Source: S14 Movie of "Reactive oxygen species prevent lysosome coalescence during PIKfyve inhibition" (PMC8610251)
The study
The authors use cultured cells, mainly RAW 264.7 mouse macrophages, to test how reactive oxygen species affect lysosome size, number and movement, in particular when the lipid kinase PIKfyve is inhibited. They also test the role of the microtubule system.

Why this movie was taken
It is the vehicle-only control for a set in which other RAW cells received 1 or 10 µM paclitaxel, a microtubule-stabilising drug, for 60 min. Lysosomes (here including late endosomes and endolysosomes) were pre-loaded with the fluid-phase dye Lucifer yellow, shown in white on black; nothing else is labelled. Single panel, live spinning disc confocal, one mid-cell plane every 4 s for about 3 min; printed clock 0:00 to 3:01. Scale bar 7 µm. The thin pale lines over the image are probably tracks from the Imaris tracking software used for the analysis, but the caption does not say so.

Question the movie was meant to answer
How, and how far, do lysosomes move over 3 min in macrophages given vehicle only, as a baseline for comparison with paclitaxel-treated cells?

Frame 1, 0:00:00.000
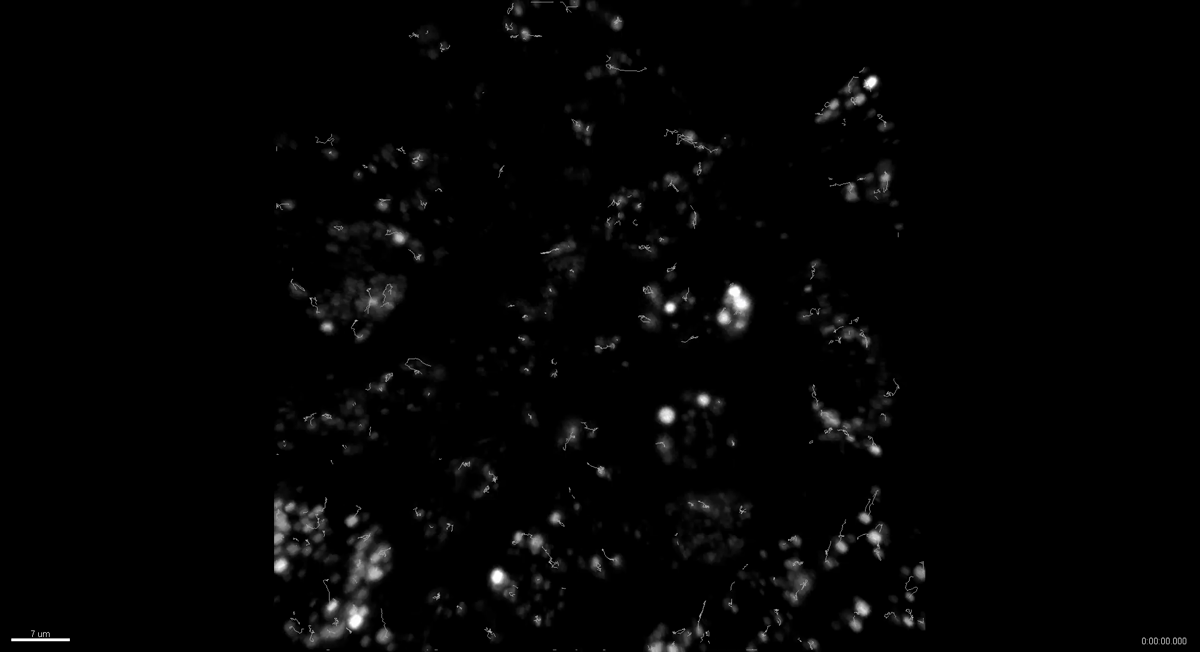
These macrophages carry many separate lysosomes, the acidic compartments that receive and digest what the cell takes up. RAW cells drink in Lucifer yellow by fluid-phase uptake and pass it along the endocytic route, so the dye fills the lumen of late endosomes, lysosomes and their hybrids. In other work, kinesins carry such organelles outward along microtubules and dynein carries them inward, with pauses and reversals between runs. Encounters allow fusion or brief content exchange, while fission, which needs PIKfyve, keeps the organelles small and numerous. Paclitaxel-treated cells will test what stabilising microtubules does to this traffic; these vehicle-only cells set the baseline.

At the start, most lysosomes are discrete, roughly micrometre-sized bodies with no swollen vacuoles, as expected with PIKfyve uninhibited. Several groups curve around dark, dye-free areas that are probably nuclei, though cell borders are unlabelled. Dye load differs widely: a few compact clusters are very bright and others faint, probably reflecting uneven uptake, organelle volume and focal depth. One still frame cannot show movement, but the overlaid lines, if they are whole-movie tracks, foretell mostly tangled, confined paths with a few straighter runs of a few micrometres, as expected of intermittent motor transport.

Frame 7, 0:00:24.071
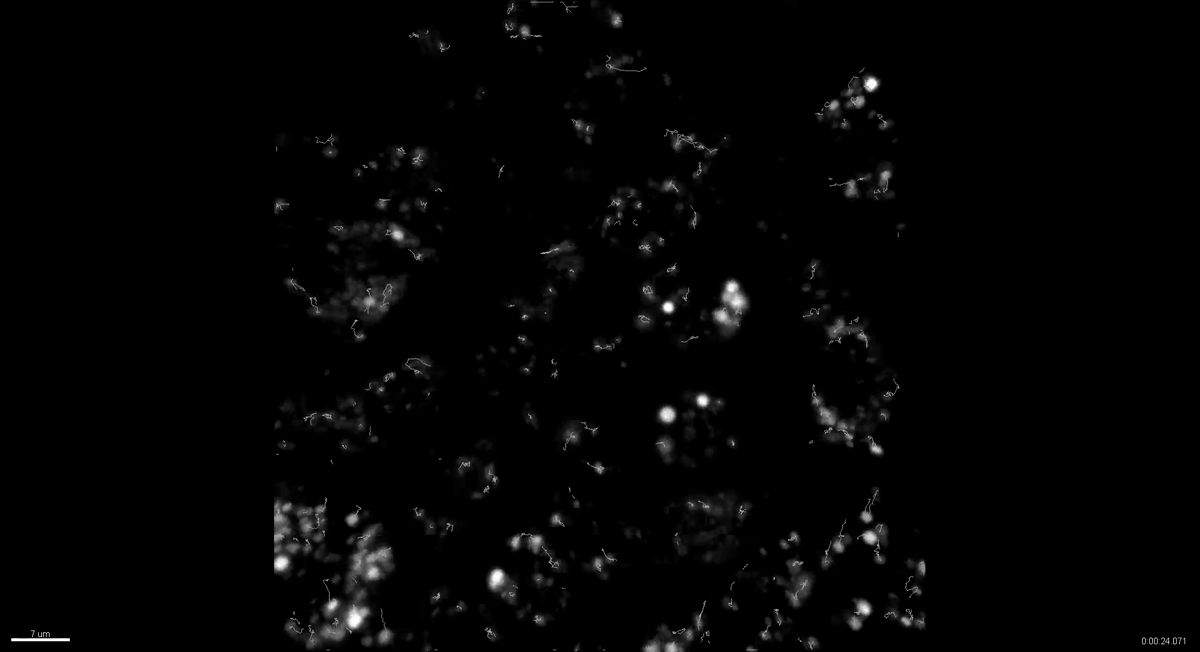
Most lysosomes are held near where they started, jostling rather than travelling. The brightest isolated ones shift by only 0.2 to 0.3 µm in 24 s, far below the roughly micrometre-per-second pace of motor-driven runs known from other cells. They are probably paused, tethered or pulled both ways by opposing motors, or simply crowded by cytoplasm. One faint organelle does travel, about 2 µm along the rim of a curved group in the first 16 s, though it is dim enough that its identity is uncertain.

In the very bright cluster, the upper lysosome creeps outward by about half a micrometre and the compact group loosens, with some members dimming. Neighbours sliding apart and tilting out of the single plane would explain this; it need not mean fission or loss of dye. At the lower edge of one perinuclear group, a bright lysosome is steady for two frames, loses more than half its signal in 4 s and is nearly gone by 0:12. It fades in place and no neighbour gains its signal. A fast drop out of the plane is likely, but exocytosis or rupture would look the same.

The overlaid lines have not grown, which supports reading them as whole-movie tracks, so their longer runs mostly belong to other moments.

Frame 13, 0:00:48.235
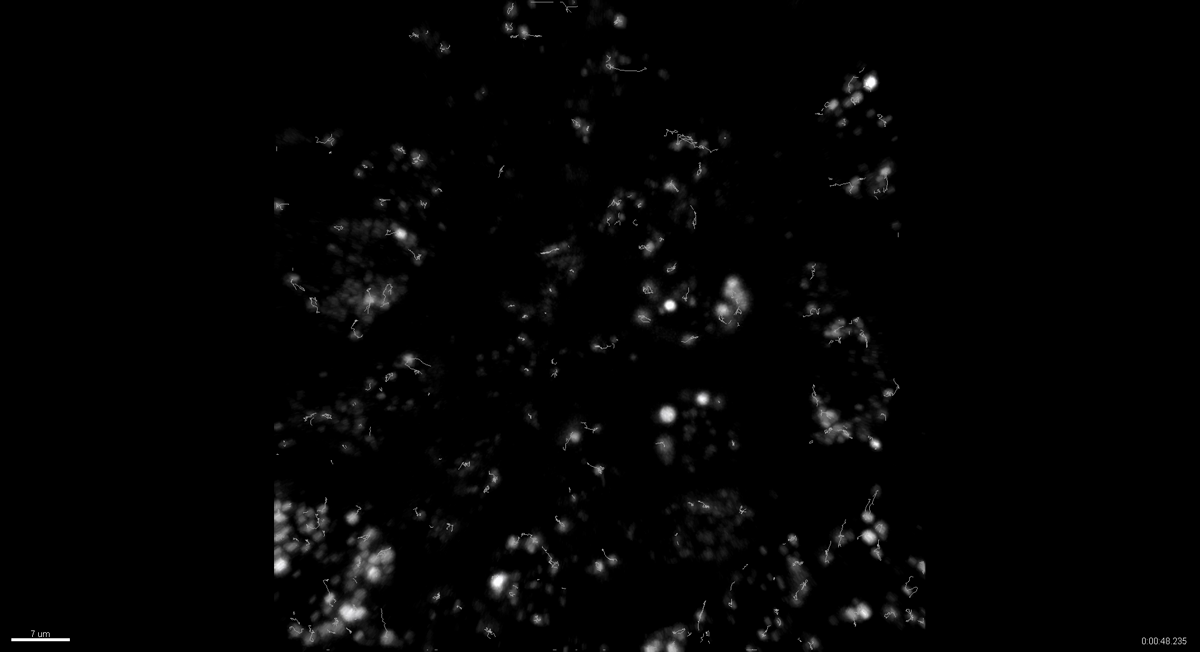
Lysosomes continue to make small, local movements, and few leave their neighbourhood. The most heavily loaded isolated ones end within about 0.3 µm of where they were 24 s earlier, so their near-standstill persists, probably through tethering, crowding or balanced motor pulls.

The bright cluster keeps rearranging slowly: its upper lysosome creeps about another 0.4 µm outward and dims, leaving brightness more even across the group. Members tilting out of the plane remain the likeliest cause; transfer of dye between touching lysosomes is possible but not shown.

The main exception is the faint organelle on the rim of the curved group. It moves about 1.9 µm farther along its curved track in roughly 20 s, at about 0.1 µm/s, and becomes about three times brighter as it slows. It has therefore moved laterally and probably also risen into the plane, as a slow or interrupted motor pull could do. No division is resolved anywhere.

In a dim cell, hazy dye becomes many separate puncta only in the last frame, as compression blur clears across the whole image at once, so this is not sudden fission.

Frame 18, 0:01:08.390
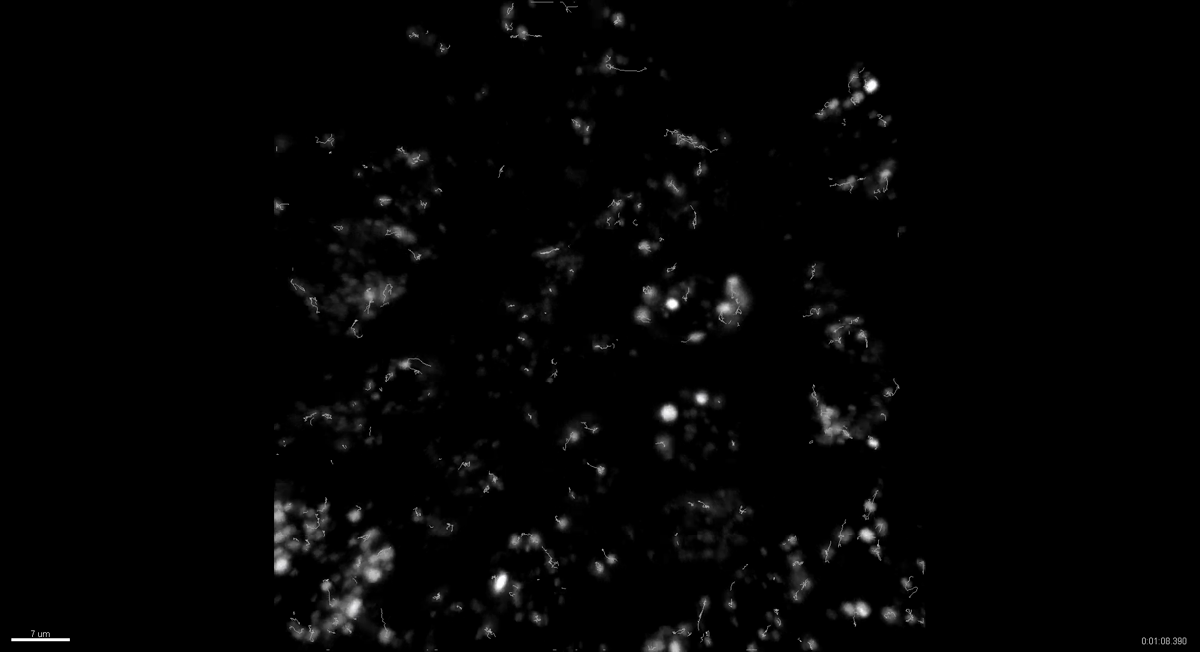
Most lysosomes stay in their neighbourhoods for a third interval, but a few now make slow, directed moves. A moderately bright one at the edge of a dense group slides about 1.5 µm outward along its nearly straight track in 20 s, leaving its neighbours behind. In a small group near the edge of the field, another starts outward and covers about 1 µm. Both average under 0.1 µm/s, far slower than an uninterrupted motor run, so weak, opposed or intermittent motor pulls would fit, with faster bursts possibly hidden between frames. The isolated bright lysosomes again shift by only about 0.2 to 0.4 µm, consistent with tethering, crowding or opposing pulls.

Depth changes probably explain another change: in a densely packed cell, a bright perinuclear lysosome loses about 40% of its peak signal, and total signal around it falls too. In another group, a very bright lysosome comes to look slightly elongated, perhaps through deformation or two touching organelles; neither fusion nor fission is resolved. A large perinuclear-type clump looks more confluent, as its members probably settle closer together or overlap. No swelling develops.

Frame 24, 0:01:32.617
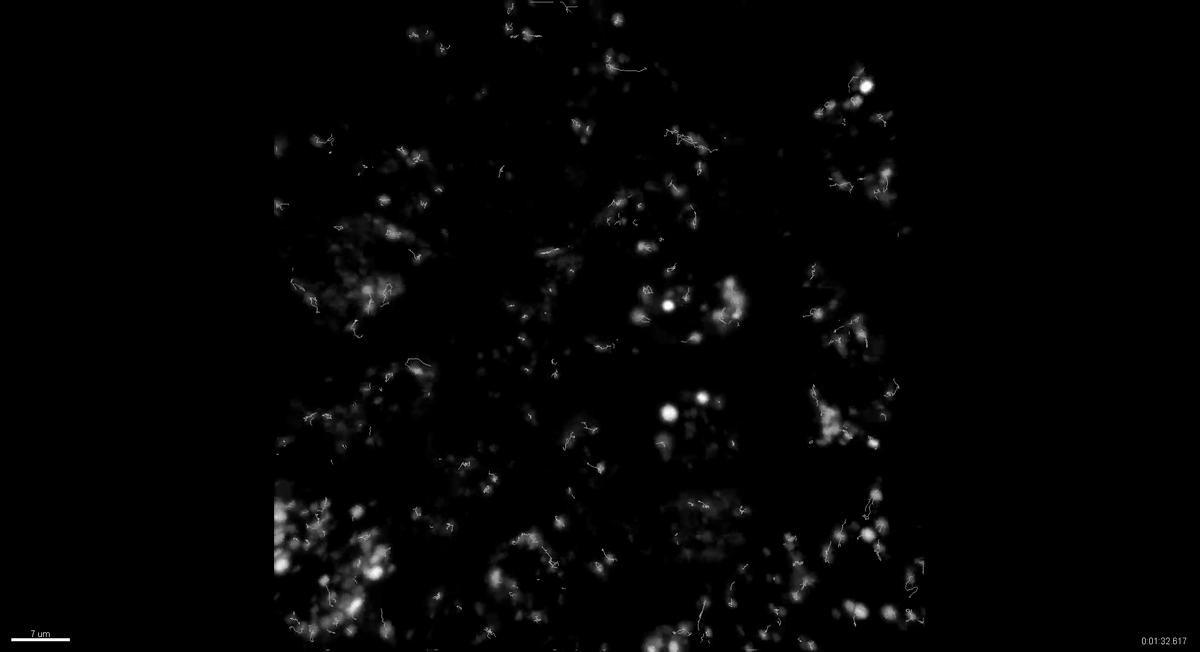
Most lysosomes remain confined, while one of the heavily loaded ones, which had looked elongated, fades. It shifts about 0.8 µm, stays bright for the first 8 s or so, then falls to a little over half its peak signal. The gradual loss with no bright partner appearing makes a slow tilt or sink out of the single imaged plane most likely. Rupture or exocytosis would usually be more abrupt, but neither can be excluded without depth information. Its earlier elongation remains unexplained; no separating daughters are resolved.

On the far side of the same curved group, two lysosomes close up until they look nearly continuous, which could be docking, overlap or fusion.

The isolated bright lysosomes in other cells hold their brightness and shift by roughly 0.5 µm or less, so this fading is local rather than general bleaching.

A minority are still being moved. In one small peripheral group, a lysosome continues outward by about 1.5 µm along its track. The rim organelle of another group turns back and moves about 1.5 µm the other way, close beside its outward path. Such a reversal is what opposing kinesin and dynein produce on other lysosomes (PMC9452499), though microtubules are not visible here.

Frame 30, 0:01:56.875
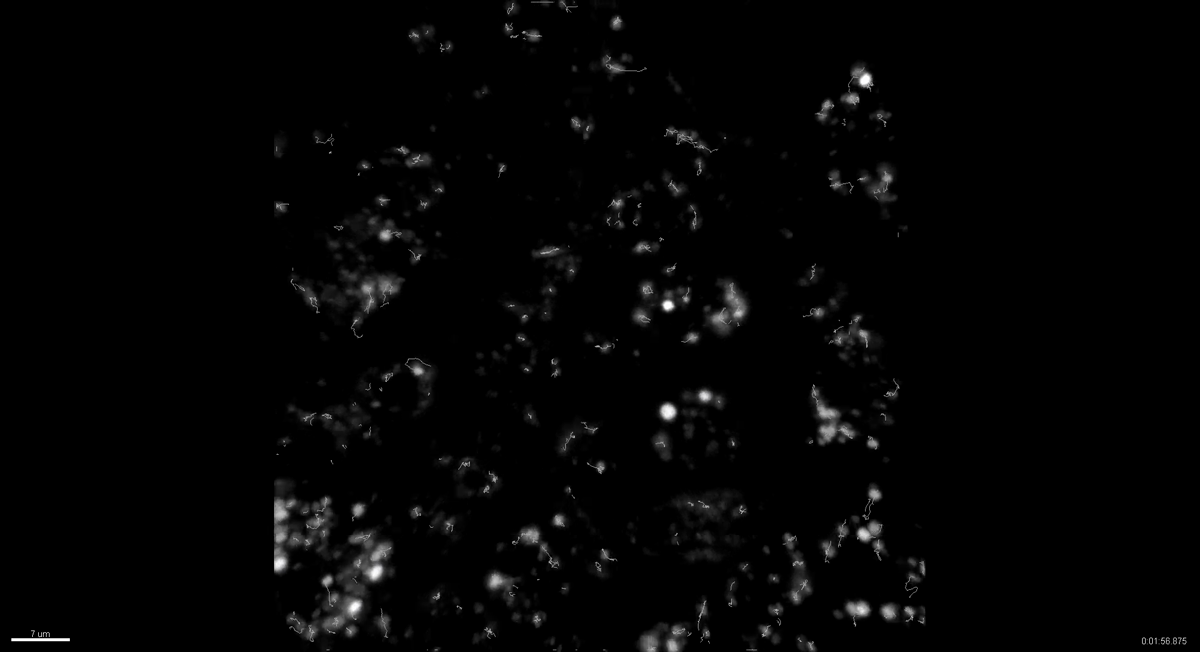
The lysosomes still mostly jostle within small territories, but one heavily loaded organelle shows stop-and-go movement. In the small group near the edge of the field, it barely moves for about 12 s, then shifts by roughly 0.4 to 0.5 µm between two frames and creeps on, ending about 0.8 µm away. A brief motor pull after a pause would fit. Some neighbours shift by about 0.5 µm too, but mostly crosswise to its path, so the group is not simply carried along together, although local cytoplasm or the cell edge may contribute. The isolated bright lysosomes in other cells move only about 0.4 µm or less, which argues against stage drift.

Packing also changes locally. In the dense clump that had looked confluent, a dark gap opens between two halves that both stay bright, supporting crowding or overlap rather than lasting fusion, and giving no evidence of fission. In a perinuclear group, one lysosome becomes brighter and more compact, probably by moving into the imaged plane. No swelling appears.

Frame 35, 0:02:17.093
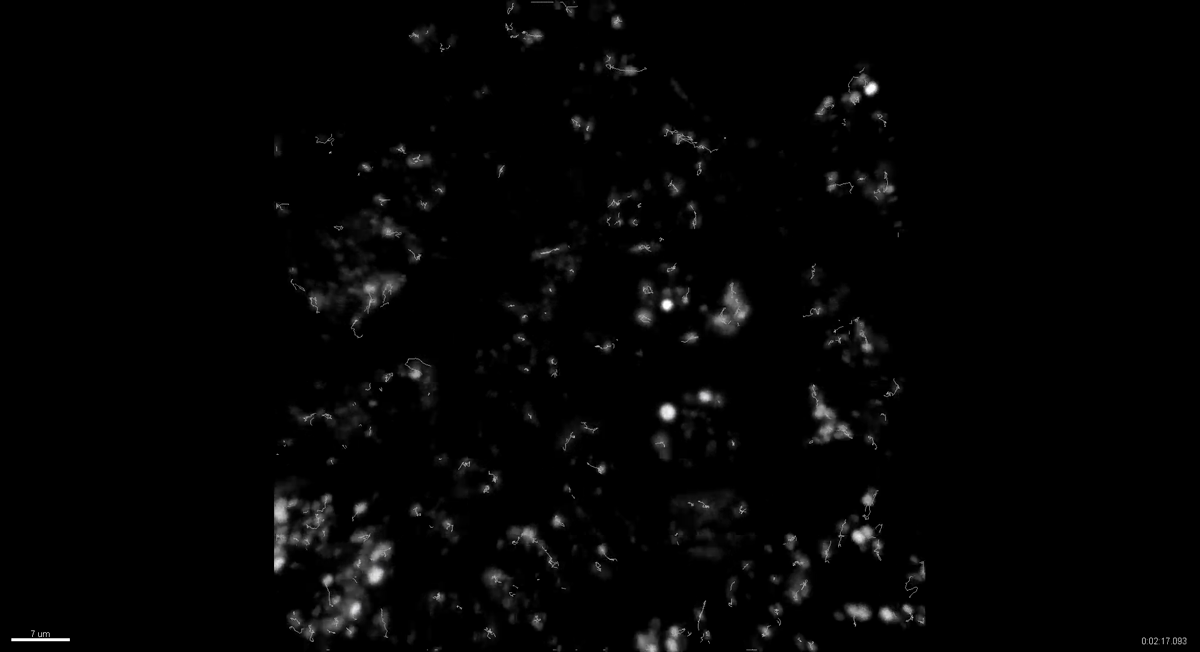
Most lysosomes stay confined, but the heavily loaded one in the small group near the edge of the field makes another stop-and-go move, now in the opposite direction. It holds nearly still for about 8 s, begins to creep, jumps roughly 0.8 µm between two frames and stops again, about 1.3 µm from its position at the start of the interval and back toward its earlier one. Averaged over those 4 s, the step is only about 0.2 µm/s, but a faster motor pull followed by a pause could be hidden between frames. Its better-resolved neighbours hardly follow, which favours a pull on this organelle itself. The reversal suggests a to-and-fro tug within a small territory, rather than transport toward a destination.

A fainter lysosome in another cell behaves differently, sliding about 1.7 µm steadily along a straight track, which looks more like directed transport. The isolated bright lysosomes shift only about 0.1 to 0.2 µm, so strong restraint and occasional transport coexist in these control cells. One curved clump becomes more tapered and continuous, probably as its members repack or overlap; fusion is not resolved. Several moderately bright lysosomes fade nearly in place, probably by leaving the plane. No swelling develops.

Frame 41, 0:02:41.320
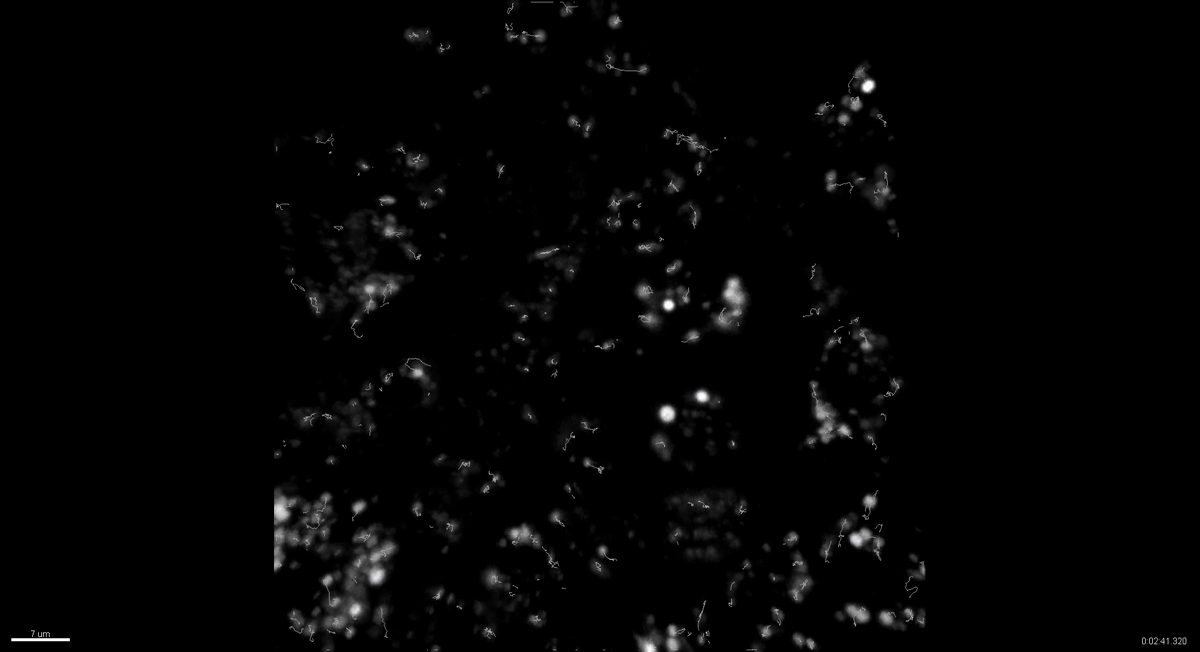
Most lysosomes remain confined, but several now make the clearest directed moves in these control cells. In a small group near the edge of the field, a moderately loaded one separates from one flank and travels about 2.5 µm in 12 s, ending clear of its former partners. The very bright neighbour shifts only about 0.5 µm, so the group is not simply being carried along together. A motor pull on this organelle fits best, although at about 0.2 µm/s on average it could include pauses, and a plane change could mimic part of the path. The faint lysosome on the straight track slides about 1.6 µm farther and then stops, and another isolated one, after staying in place, leaves along its track for nearly 2 µm. Long pauses followed by short runs fit intermittent motor transport.

The curved clump that had looked tapered and continuous regains distinct rounded bodies, and its upper members brighten sharply. Dye that had dimmed is therefore still there, favouring movement through the plane and repacking over dye loss or lasting fusion. The most heavily loaded isolated lysosomes still shift only about 0.2 to 0.4 µm, and no swelling develops.

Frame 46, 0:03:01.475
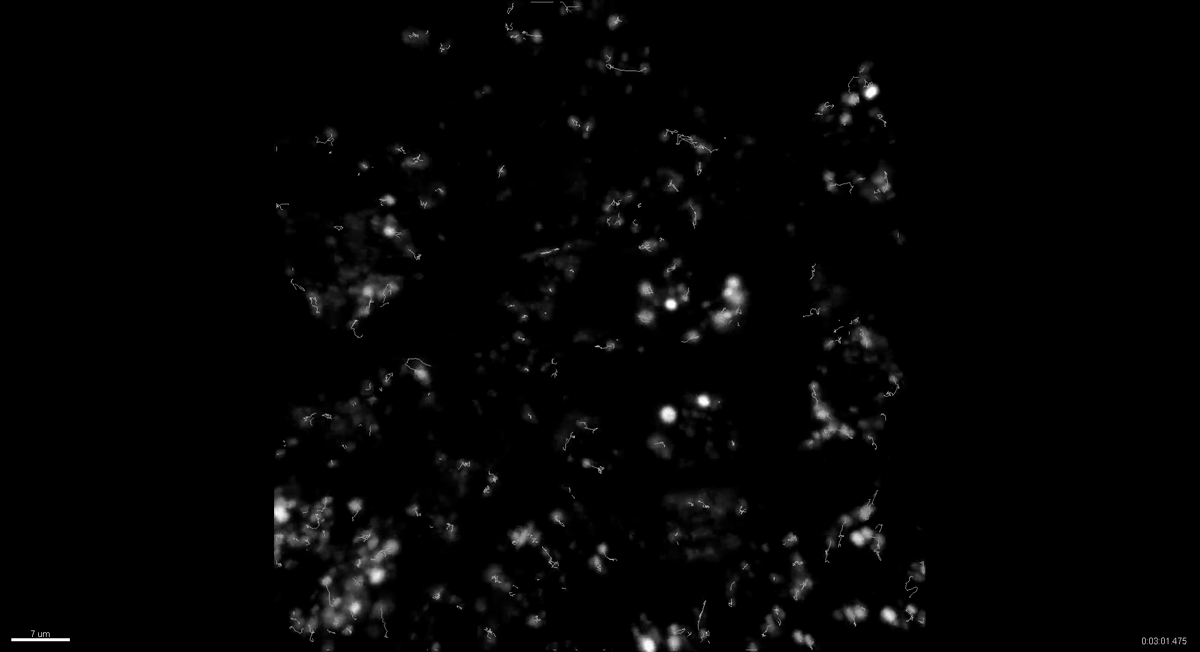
The lysosomes end the recording as they began, mostly held in small territories, with a few moved slowly and intermittently. The heavily loaded one near the edge of the field repeats its pattern: it shifts little for about 8 s, then creeps about 1 µm over the last 12 s, in the same direction as its earlier jump. A less bright neighbour does not follow, so the cell edge is probably not carrying the whole group; a weak or interrupted motor pull fits better. In another group at the same margin, a lysosome that had earlier moved outward drifts about 1.4 µm back toward a bright pair, beside its outward path, and ends less than 1 µm from where it started. Retracing a path is what reversing motors on one microtubule, or on neighbouring ones, would give.

Isolated bright lysosomes shift only about 0.2 to 0.6 µm. The bright cluster shows clearer rounded members, again favouring repacking or overlap over lasting fusion.

Over 3 min, then, the vehicle baseline is dominated by local jostling, with about half the lysosomes that can be followed throughout ending within 1 µm of their start. A minority make slow directed moves of about 1.5 to 3 µm, and none swells. The 4 s sampling and single plane could hide faster bursts and vertical travel.

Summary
Macrophages take up fluid continuously and pass it to lysosomes, here loaded with Lucifer yellow. In other cells, kinesin and dynein move these organelles along microtubules in runs, pauses and reversals (PMC9452499), while tethering and crowding restrain them. In these vehicle-only cells restraint dominated. At 0:00 each group held many discrete lysosomes, several groups curving around probable nuclei. Over the first minute most jostled in place, and the bright isolated ones shifted only 0.1–0.4 µm per 20–24 s, but a rim organelle went about 4 µm around a curved group by 0:48. Between 0:48 and 1:33 one lysosome slid more than 2 µm outward along a straight line, another moved nearly 3 µm outward, and the rim organelle turned back. From 1:33 to 3:01 a heavily loaded lysosome near the field edge moved to and fro in steps of about 1 µm; from about 2:00 a fainter one slid about 3 µm along a straight track, and by 2:41 another had covered 2.5 µm in 12 s. By the end the outward mover had nearly retraced its path. Clumps tightened, dimmed, re-separated and brightened, favouring repacking and depth changes over lasting fusion. No swelling developed.

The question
The movie answers partly. Of about 70 lysosomes that could be followed throughout, half end within 1 µm of their start and roughly one in six ends more than 2 µm away. The bright isolated ones, net 0.2–0.4 µm, are more restrained than the typical lysosome. Directed moves reach about 3 µm at mean speeds of about 0.1–0.2 µm/s, with long pauses. The overlaid lines, if whole-movie tracks, agree: most are short and tangled, with a few straighter ones of several micrometres. Sampling every 4 s can hide fast bursts, and one plane misses vertical travel. Motor dependence is inferred: microtubules are unlabelled, and in the companion nocodazole movie some lysosomes also shift by micrometres, so displacement alone does not prove microtubule transport. This control alone cannot show what paclitaxel does.

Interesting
1. Some lysosomes go out and come back almost along the same path, as the peripheral one does between about 1:00 and 3:01. This suggests motors reversing on a fixed track. Confidence is moderate, because the cell part could also sway. Test: image labelled microtubules at several frames per second and block dynein or kinesin separately.

2. Several of the largest, brightest isolated lysosomes barely move. Tethering or drag is possible, but among all tracked lysosomes brightness did not predict less movement, and one loaded lysosome did move. Confidence in a size effect is low. Test: regress displacement on volume and dye content in fast 3D imaging, before and after microtubule depolymerisation.

3. Dye signal is lost at two speeds: one bright lysosome nearly vanishes in place between 0:04 and 0:12, another fades slowly from about 1:16. Leaving the plane is likeliest, and the bright cluster's recovery by 2:41 shows that such dimming can reverse. For the abrupt case exocytosis or rupture remains open. Test: rapid z-stacks with a galectin-3 damage reporter and a surface-fusion assay.

4. Dye load differs greatly between neighbouring groups, probably separate cells; one stays dim and densely packed throughout. This could reflect different uptake or dye retention, or simply focal height. Confidence is high for the difference, low for its cause. Test: whole-cell volumes with a membrane label, a second dye pulse and a LAMP1 marker.

